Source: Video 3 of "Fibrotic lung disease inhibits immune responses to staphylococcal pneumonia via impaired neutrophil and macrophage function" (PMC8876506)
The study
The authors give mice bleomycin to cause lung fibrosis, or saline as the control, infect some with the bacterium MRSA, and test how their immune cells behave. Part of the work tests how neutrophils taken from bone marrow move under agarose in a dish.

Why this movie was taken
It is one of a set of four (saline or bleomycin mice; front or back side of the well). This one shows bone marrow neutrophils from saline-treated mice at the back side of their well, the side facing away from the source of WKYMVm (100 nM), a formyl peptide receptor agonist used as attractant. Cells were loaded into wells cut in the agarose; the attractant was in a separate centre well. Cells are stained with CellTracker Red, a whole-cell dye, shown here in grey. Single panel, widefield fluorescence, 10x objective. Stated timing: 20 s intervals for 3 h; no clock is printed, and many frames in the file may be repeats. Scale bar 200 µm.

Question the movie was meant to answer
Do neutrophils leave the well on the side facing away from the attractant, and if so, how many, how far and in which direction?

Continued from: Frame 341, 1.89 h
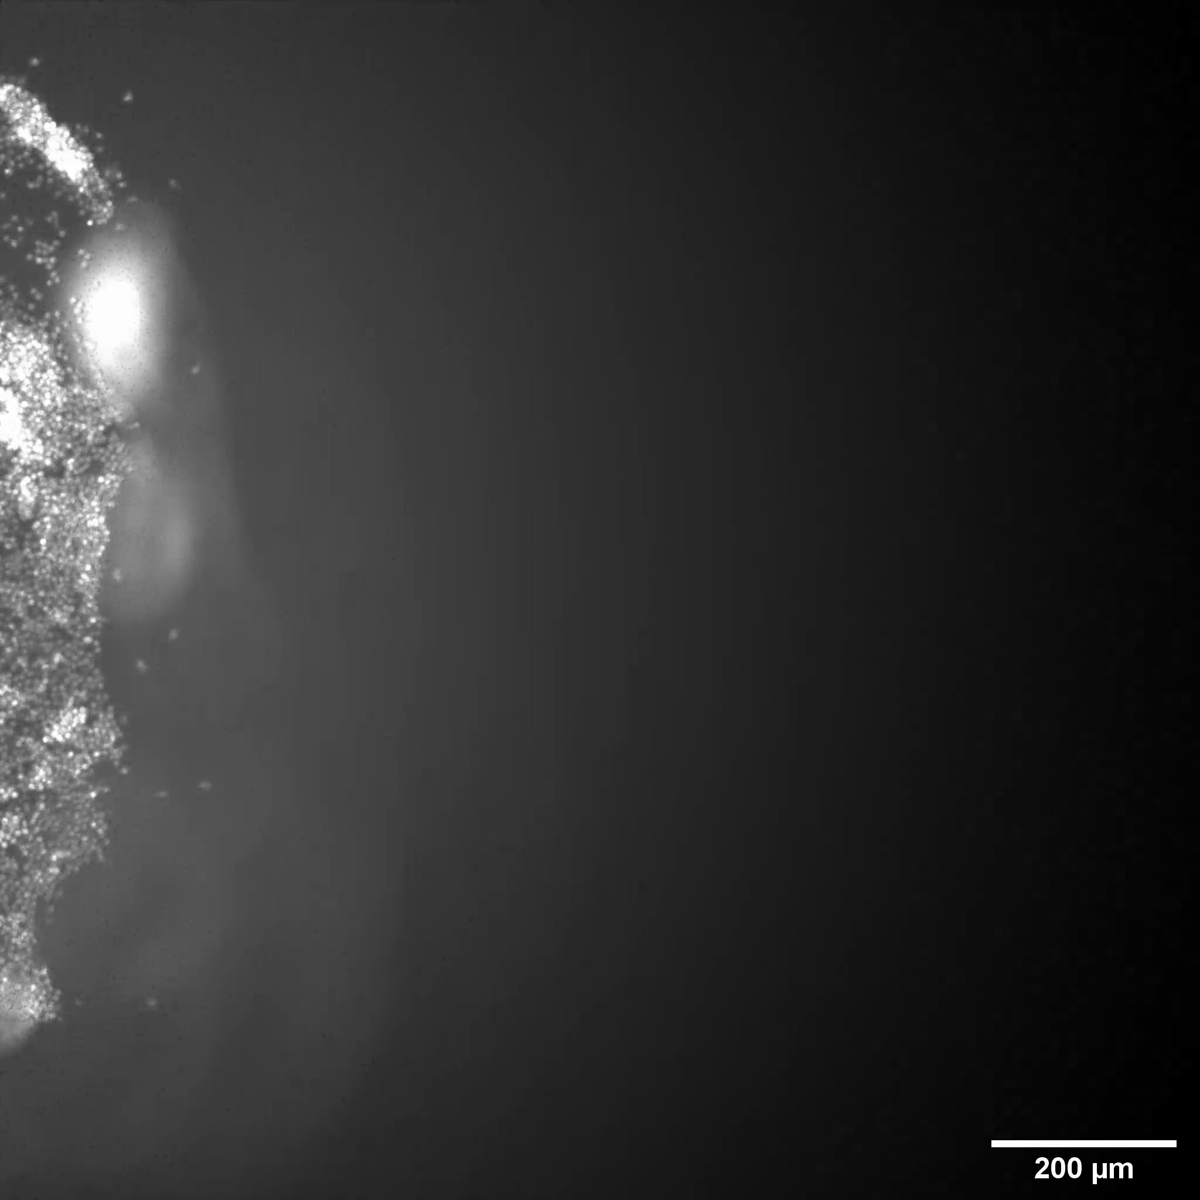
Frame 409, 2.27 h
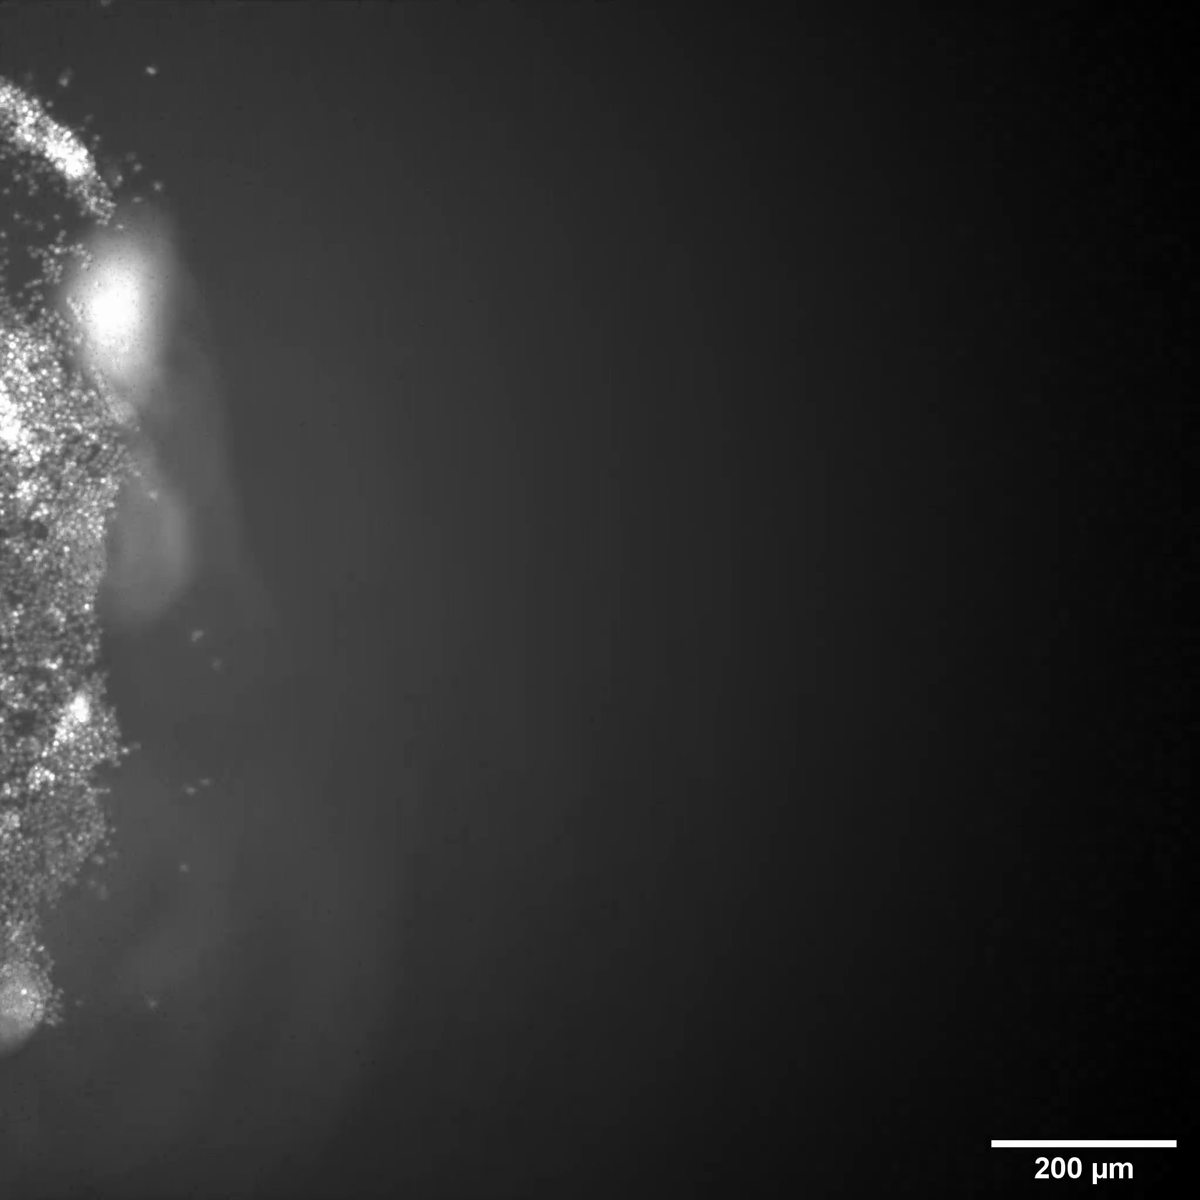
The neutrophils keep leaking out as single crawlers, now about fifteen, and still without a common heading. The clearest one leaves the open gel near the lower lobe, runs about 150 µm along the margin rather than away from it in about 15 min (roughly 10 µm/min if the stated times hold), then stops beside the lobe's upper end for the last frames. Another beside the bright lobe turns back and is lost in its glare by about 2.0 h. Off the middle of the sheet, the farthest cell turns back by about 40 µm as another comes out, and the two meet at about 2.2 h. The leading cells are about 100–120 µm out, and the one beyond the lower end has not moved.

Such run-and-pause behaviour fits a front that persists for minutes and then collapses, so the machinery for crawling works, while steering by WKYMVm is not obvious here. Chemokinesis and spontaneous motility remain indistinguishable without an attractant-free control.

The sheet's edge holds. A bright compact group appears inside it at 2.27 h, from one view to the next. That is too quick for cells to gather by crawling, so a raised clump has probably dropped or slid onto the sheet.

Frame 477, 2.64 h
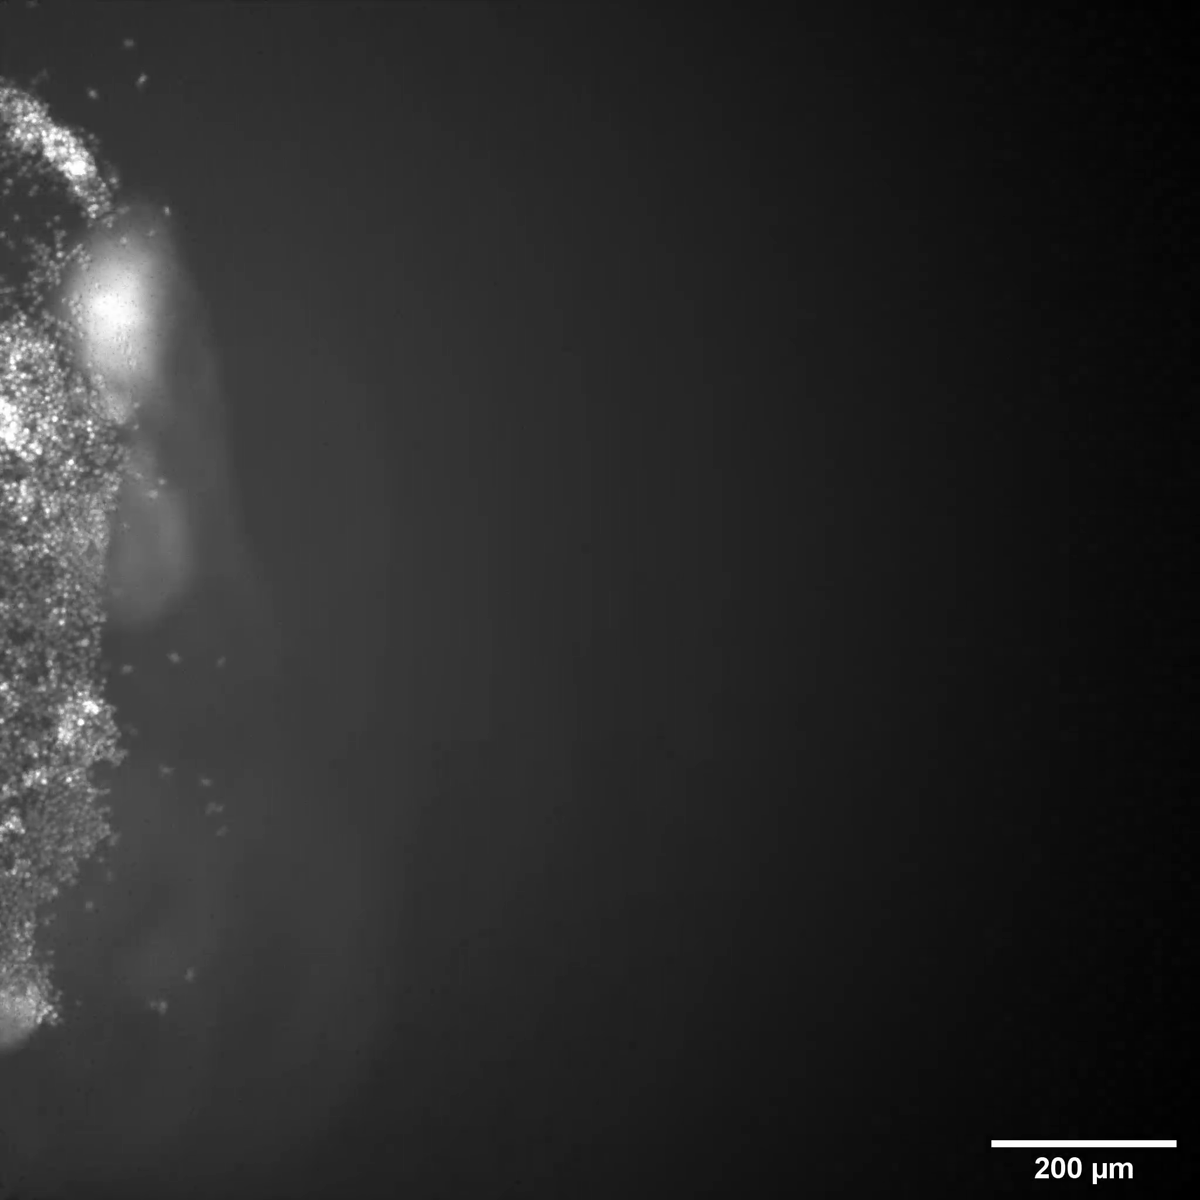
The neutrophils outside the well still wander, with no outward wave following the first escapees. Below the lower lobe, one cell crawls about 50 µm back toward the sheet by 2.46 h (roughly 4 µm/min if the stated times hold). It then meets a cell newly come out of the sheet; they touch at about 2.58–2.60 h and separate, though which is which is uncertain. Their neighbour farther out barely moves, and the cell paused at the lobe's upper end stays there. Beyond the lower end, two recent escapees meet at about 2.54 h, travel outward side by side for about 5 min over some 50 µm, then part, one passing close to the long-stationary cell. Such unequal behaviour in the same area suggests each cell's polarity mostly cycles on its own, with brief contact perhaps aligning neighbours, rather than all reading one strong cue.

In other settings, neutrophils recruit each other with leukotriene B4 [PMC9576560]; these brief encounters gather no further cells, so they give no sign of such swarming. The compact group on the sheet has loosened into separate cells, as expected of a clump spreading after it landed.

About twenty cells are outside, the farthest roughly 130 µm from the margin, beyond the lower end. The sheet's edge still holds.

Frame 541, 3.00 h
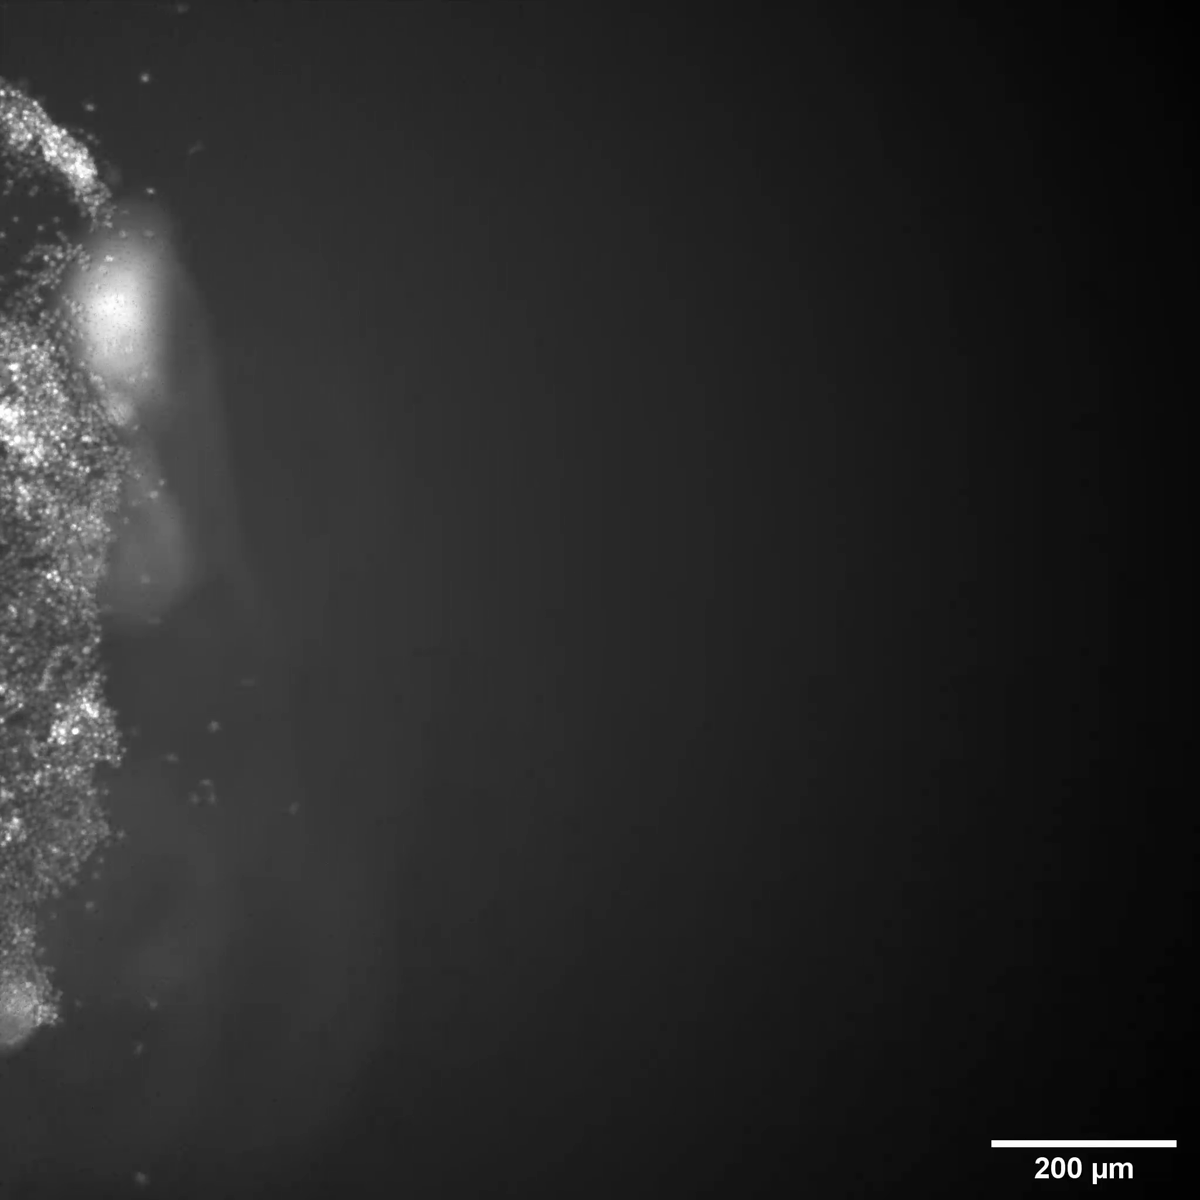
The neutrophils outside the well keep dispersing as single crawlers, and the leading ones are now farther out. One leaves the small group off the middle of the sheet and ends about 180 µm from the edge, while three cells remain close together there. Below the lower lobe, one cell covers about 80 µm obliquely outward (roughly 4 µm/min if the stated times hold) as its neighbour advances less than half as far. Beyond the lower end, one of the recent pair travels on, mainly parallel to the margin, to about 180 µm from the well. The other turns back and then follows the same way at a distance, while the long-stationary cell between them stays exactly where it stopped. Beyond the upper end another reaches about 160 µm. Those paused on the lower lobe barely move.

This is what random walks from a crowded source would produce: the front spreads outward without being steered there. Repulsion from WKYMVm is possible but unlikely, given the earlier turns and returns.

By the end, only about fifteen to twenty cells are visible outside, and the sheet's edge holds. Whether most cells held back because they were steered toward WKYMVm or simply stayed inactive needs the front-side view.

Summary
Neutrophils leave the well by squeezing beneath the agarose, using actin-driven protrusion in front and myosin contraction behind; formyl peptide receptor signalling normally biases the front toward WKYMVm. At 0.00 h the cells form a saturated mass. By 0.38–0.76 h individual, mostly round cells are visible in a sheet, probably through settling, though focus and fading saturation may contribute. One cell comes out of the sheet at about 0.71 h and is back by about 0.80 h; the mass loosens further by 1.13 h.

Sustained escape begins at about 1.16–1.22 h at the two ends of the well and at about 1.37 h in the middle. From then, single cells crawl out, turn, pause and sometimes return, at up to about 12 µm/min if the stated times hold. About ten are outside by 1.89 h, about fifteen by 2.27 h and fifteen to twenty by 3.00 h. After the early drift the sheet's edge holds, and no outward wave forms. Sparse random crawling, stimulated or spontaneous, explains this best, with dispersal from the crowded well possibly contributing. Human neutrophils without attractant also first head radially away from their well and later spread more randomly [PMC5460230].

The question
Yes, but few leave: about fifteen to twenty neutrophils are visible outside at 3.00 h, most within about 130 µm and the leaders at about 160–180 µm. They share no strong heading: while moving, they step outward somewhat more often than inward (about 46% against 31%), many go along the margin, and one goes about 95 µm out and comes all the way back (1.6–1.89 h). The movie answers clearly that visible exit is sparse and short-range (compare 0.76, 1.51, 2.27 and 3.00 h). It answers direction only partly, because tracks are few and glare may hide cells near the edge. In the companion front-side movie of saline cells, more than a hundred cells are out by 0.76 h and several hundred by 3.00 h, many crossing most of the field. That contrast points to steering by WKYMVm rather than general inactivity, if the two movies were matched for cell number. An attractant-free well is still needed to separate chemokinesis from spontaneous crawling on the back side.

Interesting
1. Sustained escape starts only after more than an hour here, whereas front-side cells are already outside by 0.38 h. Settling or slow priming alone therefore explains the delay poorly; late, weak stimulation on the far side or rare spontaneous motility fits better. I am fairly sure of the delay, though early glare could hide dim cells; its cause is a guess. Test with a fluorescent tracer of similar size, pre-formed gradients, and wells without attractant or with receptor blockade.

2. Neighbouring escapees behave differently: beyond the lower end one cell crawls out by about 1.5 h and then stays on one spot to 3.00 h, while others run past it. Since it had moved, it was not immotile from the start; it may have lost polarity, stuck firmly or been damaged. I am confident of the difference, not its source. Test by tracking cells with an actin reporter and a viability dye, with less light, and by sorting mature from immature neutrophils.

3. Some cells travel along the margin, one for about 150 µm (by 2.27 h). The cut gel edge or uneven confinement might guide them, but chance is equally plausible, so confidence is low. Test by comparing track angles around wells of different shapes, and in uniform WKYMVm.

